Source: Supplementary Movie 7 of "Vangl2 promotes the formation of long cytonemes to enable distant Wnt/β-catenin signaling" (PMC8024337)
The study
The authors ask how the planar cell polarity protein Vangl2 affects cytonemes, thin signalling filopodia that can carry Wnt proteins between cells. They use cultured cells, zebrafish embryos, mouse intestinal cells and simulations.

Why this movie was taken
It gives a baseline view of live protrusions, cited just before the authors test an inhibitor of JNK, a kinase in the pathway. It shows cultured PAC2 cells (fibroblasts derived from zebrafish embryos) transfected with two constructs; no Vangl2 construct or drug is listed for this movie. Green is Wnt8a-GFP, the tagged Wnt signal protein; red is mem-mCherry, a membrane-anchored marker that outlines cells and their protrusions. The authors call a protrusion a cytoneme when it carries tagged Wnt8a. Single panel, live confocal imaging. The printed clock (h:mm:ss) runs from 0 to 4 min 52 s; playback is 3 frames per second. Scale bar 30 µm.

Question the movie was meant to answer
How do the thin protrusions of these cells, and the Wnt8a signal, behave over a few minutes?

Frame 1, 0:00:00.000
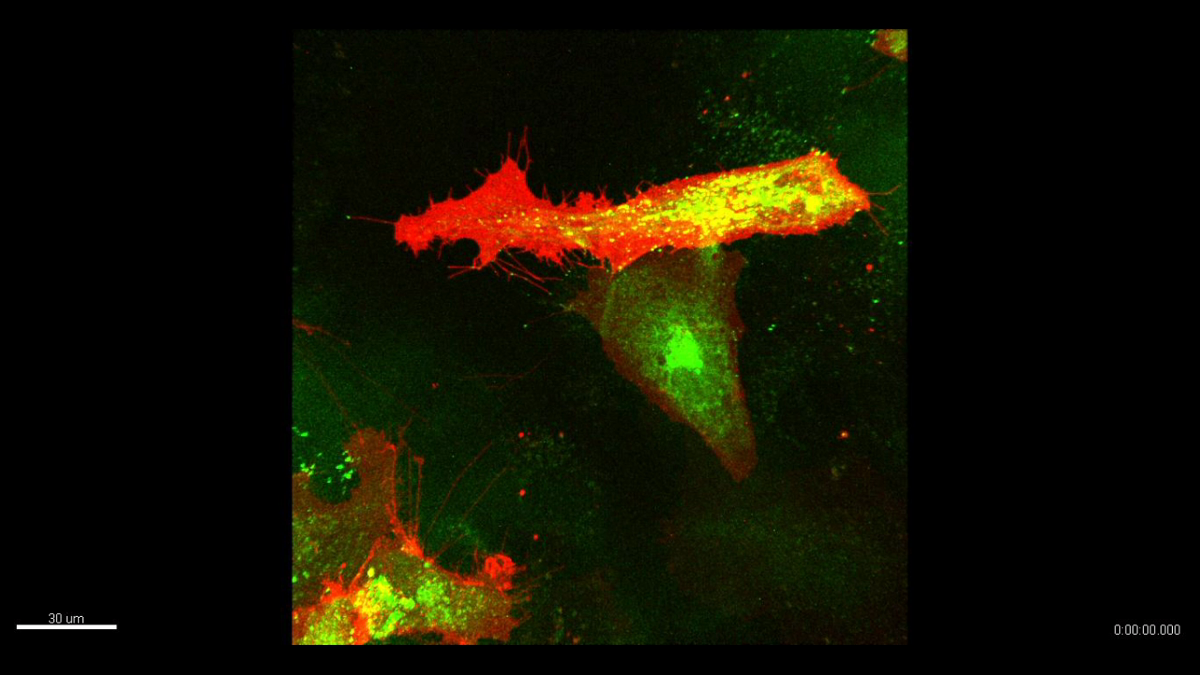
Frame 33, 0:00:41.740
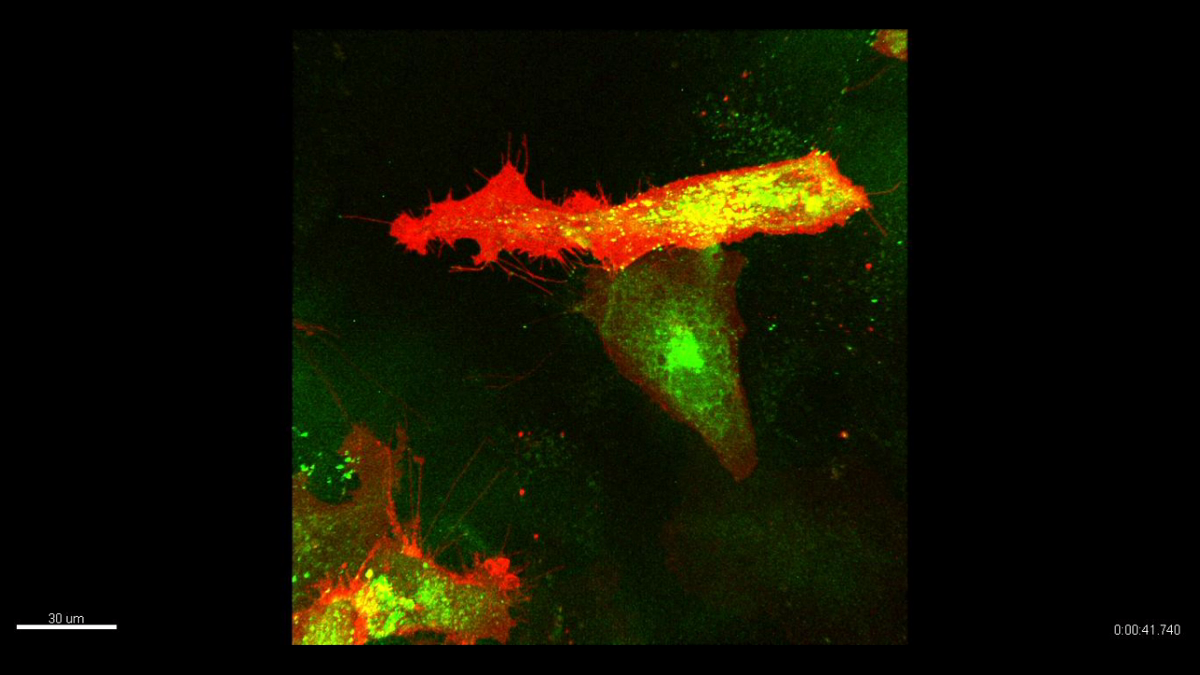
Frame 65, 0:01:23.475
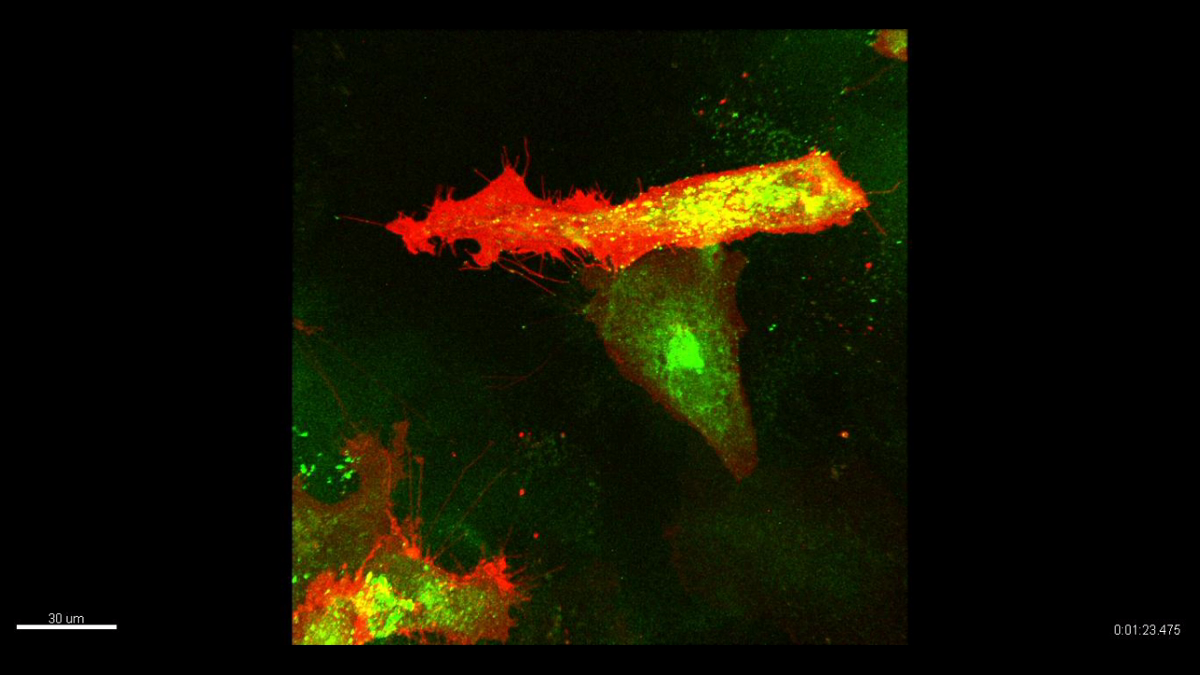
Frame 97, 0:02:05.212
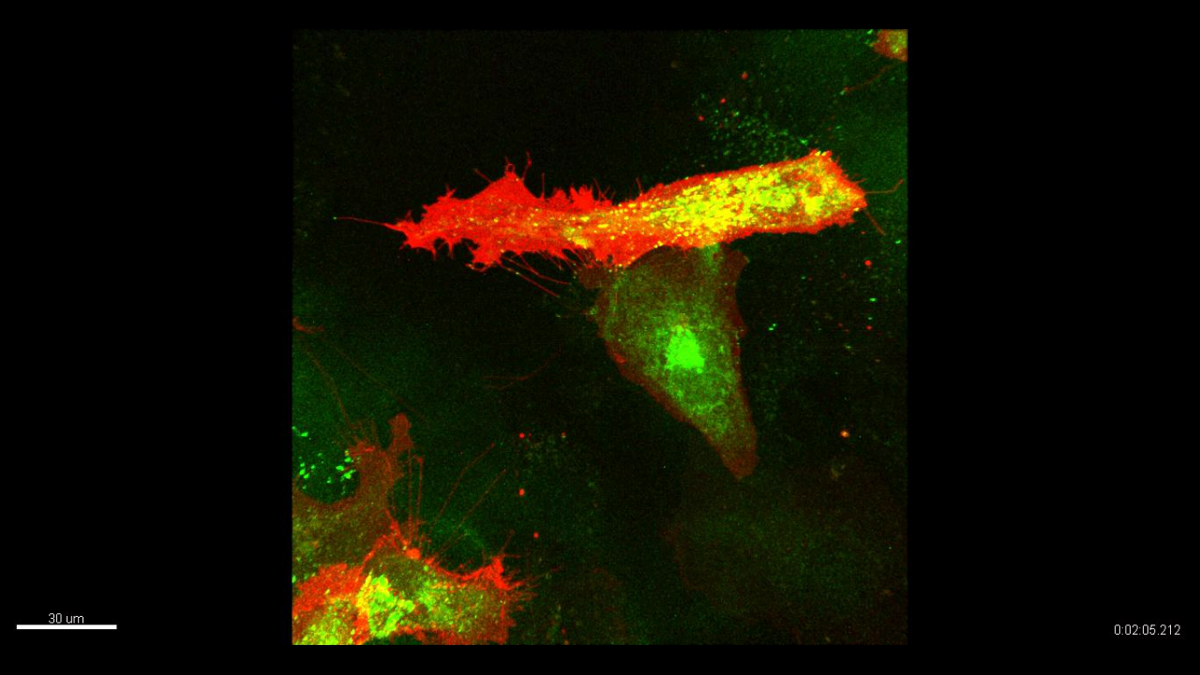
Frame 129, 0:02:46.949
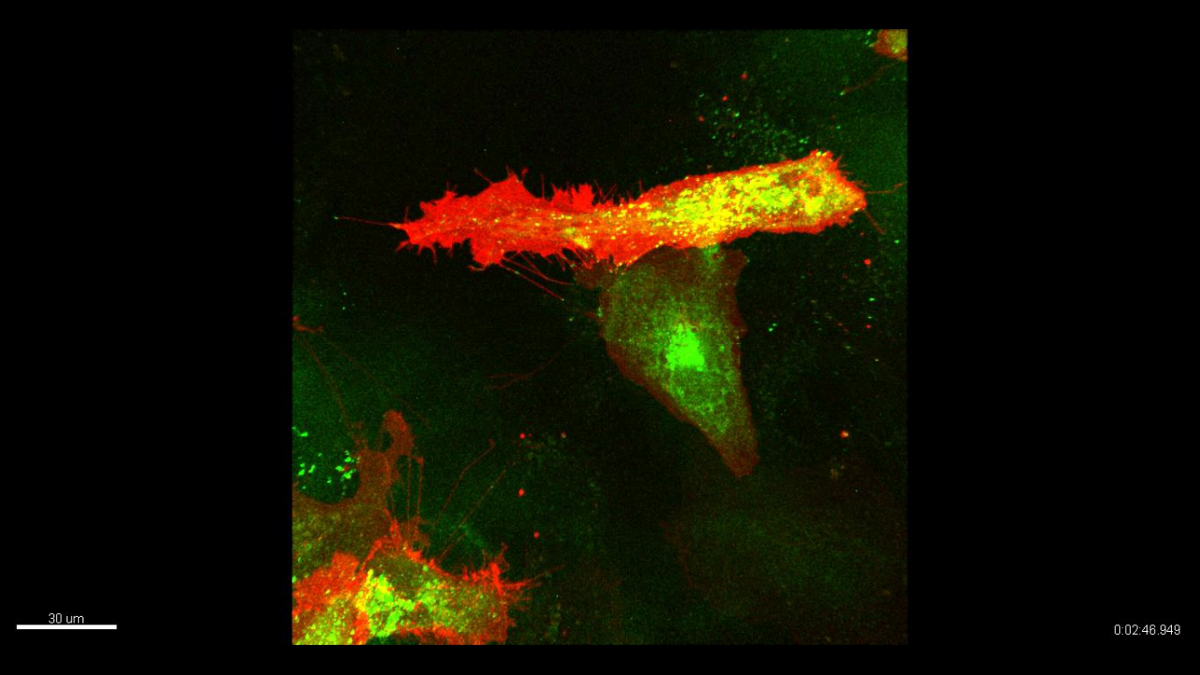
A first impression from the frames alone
A shaft Wnt8a spot stays fixed to the substrate frame while the tip spot moves out. Seen: the shaft spot barely shifts for nearly five minutes while the tip and its faint spot advance by about 5 µm, so the distance between the two spots grows. Established: filopodial actin usually flows rearward, so cargo gripping the bundle should drift toward the cell. Inference: this shaft either lacks net rearward flow or holds its Wnt8a at a substrate-anchored site, such as a shaft adhesion or a membrane-cortex clamp. A fixed shaft depot and a tip depot would be two distinct Wnt8a populations on one cytoneme, possibly with different chances of delivery.

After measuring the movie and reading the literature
Signal spots drift backward along a growing filopodium
On one cell filopodium that grew about 6 µm in five minutes, the Wnt8a spot that looked fixed is several different spots, some of which drift slowly back toward the cell.

The cause is untested: actin, adhesions and Wnt8a exchange are not shown, and everything below rests on one filopodium in one movie.

The first reader saw a Wnt8a spot on a shaft that hardly moved for nearly five minutes while the tip advanced, and inferred either no rearward flow or a substrate-anchored depot.

The file holds 29 distinct images, 10.4 s apart, and isolated debris shifts by less than 0.3 px in the median. The tip part of the claim holds: the tip spot moves out about 6.2 µm at 1.5 µm/min.

The shaft part does not hold as written. A kymograph shows several spots. A bright spot starts where a side spike leaves the shaft, drifting slightly back; a dimmer one further out moves toward the cell at 1.39±0.20 µm/min. At 83-94 s, as the spike disappears and the shaft straightens, the bright spot gives a dim one that drifts back at 0.57 µm/min and a bright one that moves forward about 2 µm. From 104 s a peak stays within about 1 µm, while from 198 s another spot is resolved moving rearward at 1.18 µm/min. Sparse still frames join different spots into one.

So 'no net rearward flow' is contradicted by the shaft's own cargo. A depot survives only for the last three minutes and only if one spot really stays. That is doubtful: in both fits the outer track falls about 0.7 µm rearward between 177 and 250 s, and the peak then moves forward again. Either a drifting spot passes a held one, or spots replace each other; fits and two-peak profiles point opposite ways. My gated tracking also favours a flat line.

Drift with the actin core or coupled membrane is the simplest reading, by inference. Published rates are 1-5 µm/min for actin and 2.2 for bound particles, and 1.9 for myosin X patches. The two faster tracks fit the low end; the slower ones fall below it, and unequal speeds on one shaft count against a single conveyor. Red brightens with the green spots, so they may be membrane swellings.

The paper cites the movie only for cytonemes forming and retracting and shows shaft spots only in stills. Wnt8a entering filopodia and staying at tips is known, as is rearward cargo drift on filopodia. What remains is a single example with another cargo. No other movie can repeat it: the one opened has a stopped clock.

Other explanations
(1) Shaft lacks rearward flow, as the first reader proposed: contradicted by B, A-rear and C on the same shaft, 3 of 3 dim track segments; 0.05. (2) Substrate-anchored depot or shaft adhesion: fits only the 104-292 s peak; against it, the bright spot hopped about 2 µm forward and the outer track later fell about 0.7 µm back; no adhesion marker; 0.15. (3) Branch point: to 73 s the spot sits where a side spike leaves the shaft and it splits as the spike goes, 1 event; may explain the early apparent fixation, 0.5. It does not explain the later peak; a short filopodium meets the shaft near x 517 only at about 209-240 s. (4) Membrane swelling or bleed-through: red brightens at the same places, and compressed video cannot cleanly separate the channels; this changes what the spots are, not how they move; 0.35. (5) Debris or another cell below: no spot is resolved at x 516-517 on the shaft before 94 s; 0.05. (6) Stage drift: excluded by a check.

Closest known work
Nearest: PMC2518865 (opened): receptor-bound virus particles drift toward the cell on filopodia with actin retrograde flow, 2.2±0.8 µm/min (n=242), some switching from diffusive to directed motion. Same direction and order of speed; different cargo, and there the flow was measured and inhibited. Left as new: the cargo (Wnt8a-GFP spots) on one filopodium. PMC6689027 (opened): myosin X patches move rearward at the speed of photoactivated actin; different protein. PMC3888416 (opened): Wnt8a puncta move from the cell surface into filopodia, stay at tips for minutes and can be released; same ligand, no rearward shaft drift in the passages read. PMC10764289 (opened): Wnt5b-Ror2 carried outward on cytonemes; cites retrograde transport of Wnt receptors on cytonemes. PMC7968926 (opened): SHH puncta on cytonemes, methods consider retrograde movement. PMC6086664 (opened): Wnt8a/Ror2 membrane and tip clusters. PMC2910478 (opened): filopodia anchored by focal complexes. PMC9457691 (opened): Wnt3 with Flot2 on cytonemes. PMC4167701 (search a check only, not opened): filopodia shaft adhesions.

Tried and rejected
Crossing versus replacement: fits with equal freedom gave RSS 16013 (crossing start) and 18067 (non-crossing start), most of the gap in the first frames, and the same positions from 177 s; two-peak fits leave a distal shoulder near 518 at 146-188 s, favouring replacement. Not decided. Mass balance at the split: summed shaft green 455-833 with no clear step, too noisy. Replication on the neighbour: forward and rearward motion, crossing shafts. Left-tip and lower-left filopodia viewed; no trackable shaft spot picked. Whole-field drift tested and excluded.

